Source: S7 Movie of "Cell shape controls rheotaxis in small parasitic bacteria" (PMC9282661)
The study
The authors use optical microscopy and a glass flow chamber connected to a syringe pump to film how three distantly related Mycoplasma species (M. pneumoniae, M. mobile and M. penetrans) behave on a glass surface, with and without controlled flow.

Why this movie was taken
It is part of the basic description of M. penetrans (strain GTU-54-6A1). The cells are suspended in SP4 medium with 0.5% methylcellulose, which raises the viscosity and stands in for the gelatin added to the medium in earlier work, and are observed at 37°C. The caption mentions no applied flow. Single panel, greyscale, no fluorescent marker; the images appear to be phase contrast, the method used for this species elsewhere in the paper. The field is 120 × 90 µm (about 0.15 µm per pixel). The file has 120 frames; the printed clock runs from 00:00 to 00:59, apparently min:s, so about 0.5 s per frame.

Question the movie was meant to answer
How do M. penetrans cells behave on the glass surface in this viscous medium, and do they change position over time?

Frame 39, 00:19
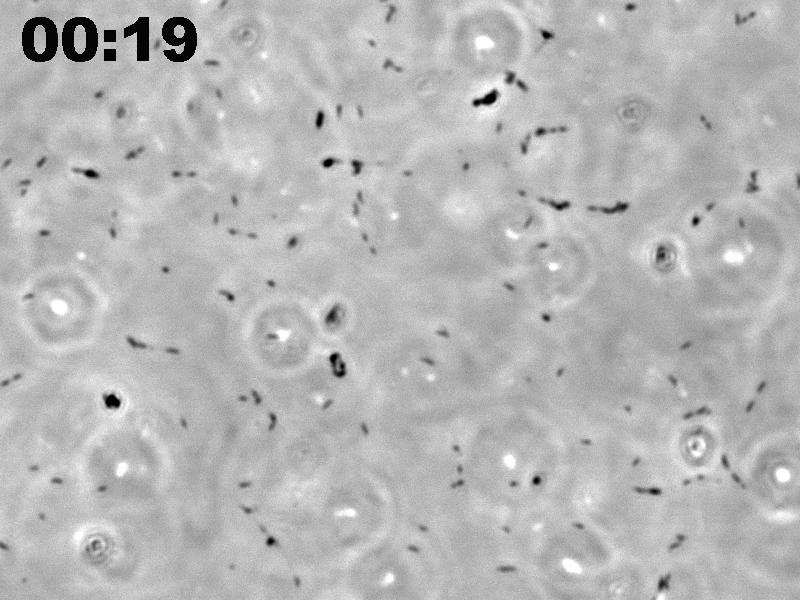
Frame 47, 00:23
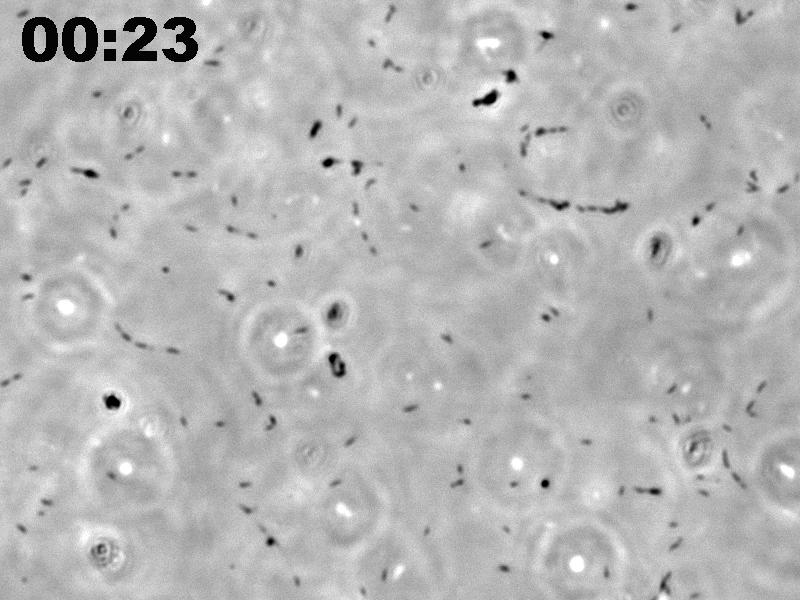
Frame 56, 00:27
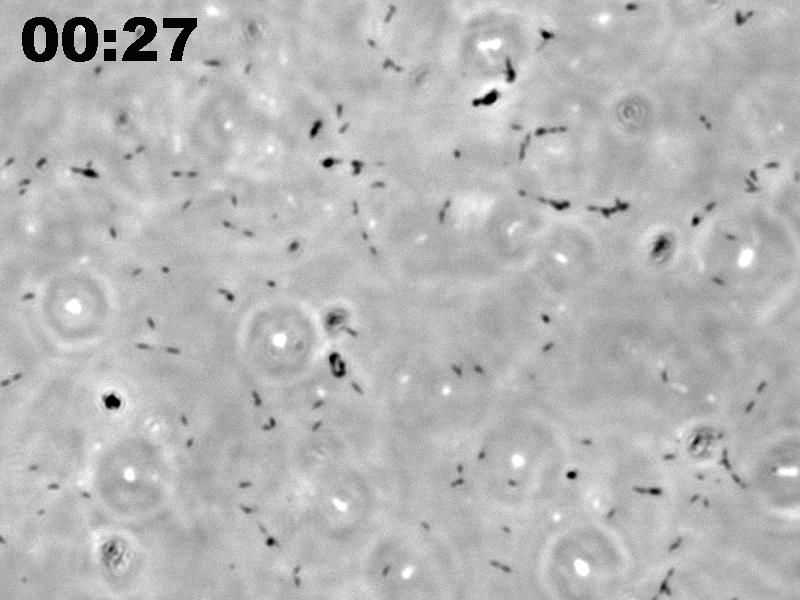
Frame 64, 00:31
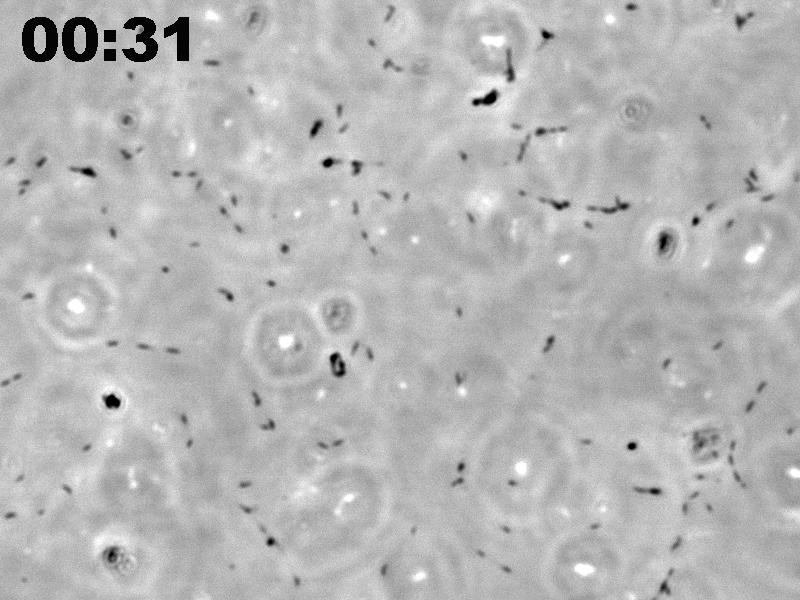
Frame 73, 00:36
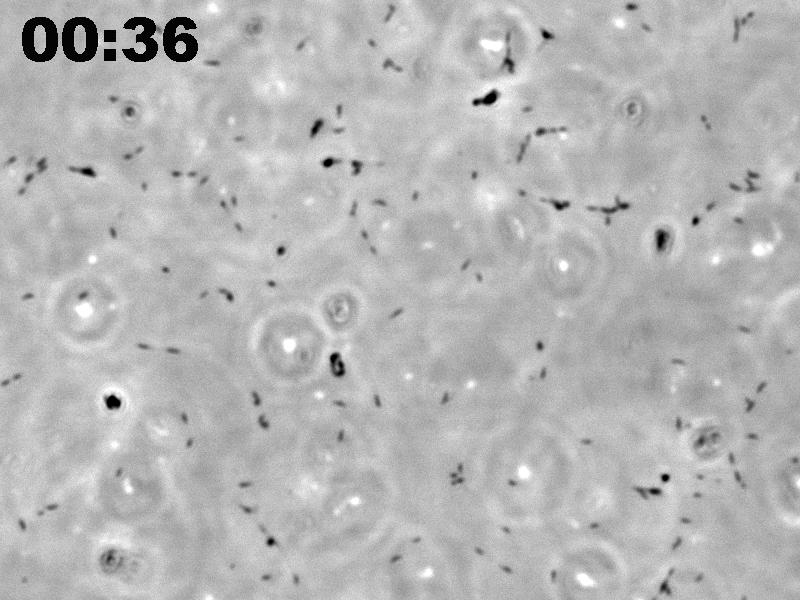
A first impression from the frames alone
A compact multicell body glides as one unit, then opens into a line of rods. Seen: the body sharpens, sets off at about frame 54–55, travels near 2.3–2.5 µm/s without coming apart, curves clockwise, slows at an anchored clump and opens into a thin line of rods by about frame 86. Its speed and turning match single rods. Inference: several packed cells can align or let one driver dominate, and anchoring of some members while others pull could unpack the body. Moving multicell packets would be a dispersal mode that the background does not mention.

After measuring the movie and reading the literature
A packet of bacteria glides, then unpacks
In one event, a tight ball holding roughly four Mycoplasma penetrans cells glides about 23 µm over glass in ten seconds, as fast as the quicker single cells, brushes past a stuck clump and then opens into a short line of rods.

What could not be tested comes first: which cells drive, how they are stacked, and whether touching the clump caused the opening. The full sequence was seen once.

Mycoplasma penetrans is normally described as a single rod gliding tip first. Here a small dark ball behaves as one traveller and then proves to be several rods. From frame 1 it is soft-edged and wanders like a floating particle (MSD exponent 0.88), becoming crisp at frames 31-34, consistent with settling. Between frames 53 and 54 it starts to run: 23 µm in under ten seconds at 2.4 µm/s, bending clockwise by about 150°. Five floating bodies moved 2 µm or less in that time, so flow did not carry it. Only 8% of 62 running rods beat its mean speed; its turning is typical.

While gliding, its centre is clipped to black. Once open and unclipped it holds about 13,000 units against 3,100 for a rod: about four cells, allowing three to five. Full-rate frames show it touch the anchored clump, slide off still round, lengthen at frame 80 and split by frame 86. Two passing rods entered and left the clump meanwhile. At frames 82-85 the clump had lost less than half a rod's worth; by frame 92 it was about 0.8 rod down, and the ball's total rose 25% on opening. A one-rod exchange is possible, but not a whole line from the clump.

The observation is confirmed, the interpretation only in part. Drag on the ball is roughly 0.3-1 pN by my estimate, against the paper's estimated 150 pN per cell, so one cell could tow the rest and the speed says nothing about cooperation. An upright bundle tipping over also fits.

Other bodies limit the claim. A second gliding body here moved at 0.66 µm/s and joined a clump; one in S8 circled at about 1.1 µm/s. So 3 heavy bodies glided, 1 at rod speed, and 1 was seen to open. Another landed body lengthened without a long glide or such a collision.

The paper does not mention packets, though S4 Fig could not be viewed. M. penetrans was not filtered, so clumps are expected. Gliding microcolonies are known in Flavobacterium, and aggregates driven by as few as one motor in Caulobacter. What is left as new is one small, fast mycoplasma case.

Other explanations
(1) Upright bundle or chain standing on its leading tips and falling over. For: small, round and very dark while gliding, then lengthens within about 1 s, as rods seen end-on would. Against: no depth information. About 35%, and compatible with the best explanation.
(2) One large or dividing cell. Against: about four rods' darkness, and separation into rod-sized pieces in about 3 s, too fast for division. About 7%.
(3) The line came wholly from the clump or passing rods. Against: full-rate frames and the material budget. About 5%; exchange of one rod is not excluded.
(4) Passive drift. Against: five bright floating bodies moved 0.7-2.0 µm over frames 54-73, against 16.2 µm for the body. Under 2%.
(5) Focus change alone. Explains the early sharpening, not the glide or separate pieces. Under 3%.
(6) Contact with the clump triggered the opening. Timing fits (1.5-3 s after contact), but n = 1, and another landed body lengthens with no such collision seen. Cannot tell.

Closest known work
NEAREST OPENED: PMC8481357 (passages), Flavobacterium johnsoniae: spherical microcolonies of a gliding bacterium move on glass, driven by base cells attached by one pole, and later disperse. Same: a compact multicell body carried by gliding cells, then dispersal. Different: another gliding machine, a sugar matrix, large microcolonies at about 0.03 µm/s over hours. Left as new: one sighting of about four M. penetrans cells doing this at 2.4 µm/s over seconds.
PMC7568532 (passages), Caulobacter rosettes: mostly sessile aggregates propelled by as few as one motor. Different: flagella and rolling.
PMC8498583 (abstract only), M. pneumoniae: a gliding cell carrying a bead in optical tweezers; load-carrying, not a packet.
PMC4937208 (abstract only), M. mobile: a tweezer bead used to detach a starved resting cell; not cargo transport.
Searches gave no mycoplasma packet report; older non-open work on M. penetrans motility could not be read.

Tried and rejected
Tested drift, repeated frames, focus, clipping, passive flow, a single-cell identity, and supply of the line by the clump or passing rods. A first automatic track slid onto the clump after frame 74, so its later values were dropped; frames 74-92 used component analysis and full-rate viewing. A low-threshold material count merged halo and neighbours and was replaced. The dark body at upper left sharpens and softens again without a long glide. The late two-body stage in S8 is uninterpreted. Packets as a regular dispersal mode: dropped, since the counts are too small. The idea that matching speed shows alignment or one dominant driver: dropped, since drag is too small to tell.

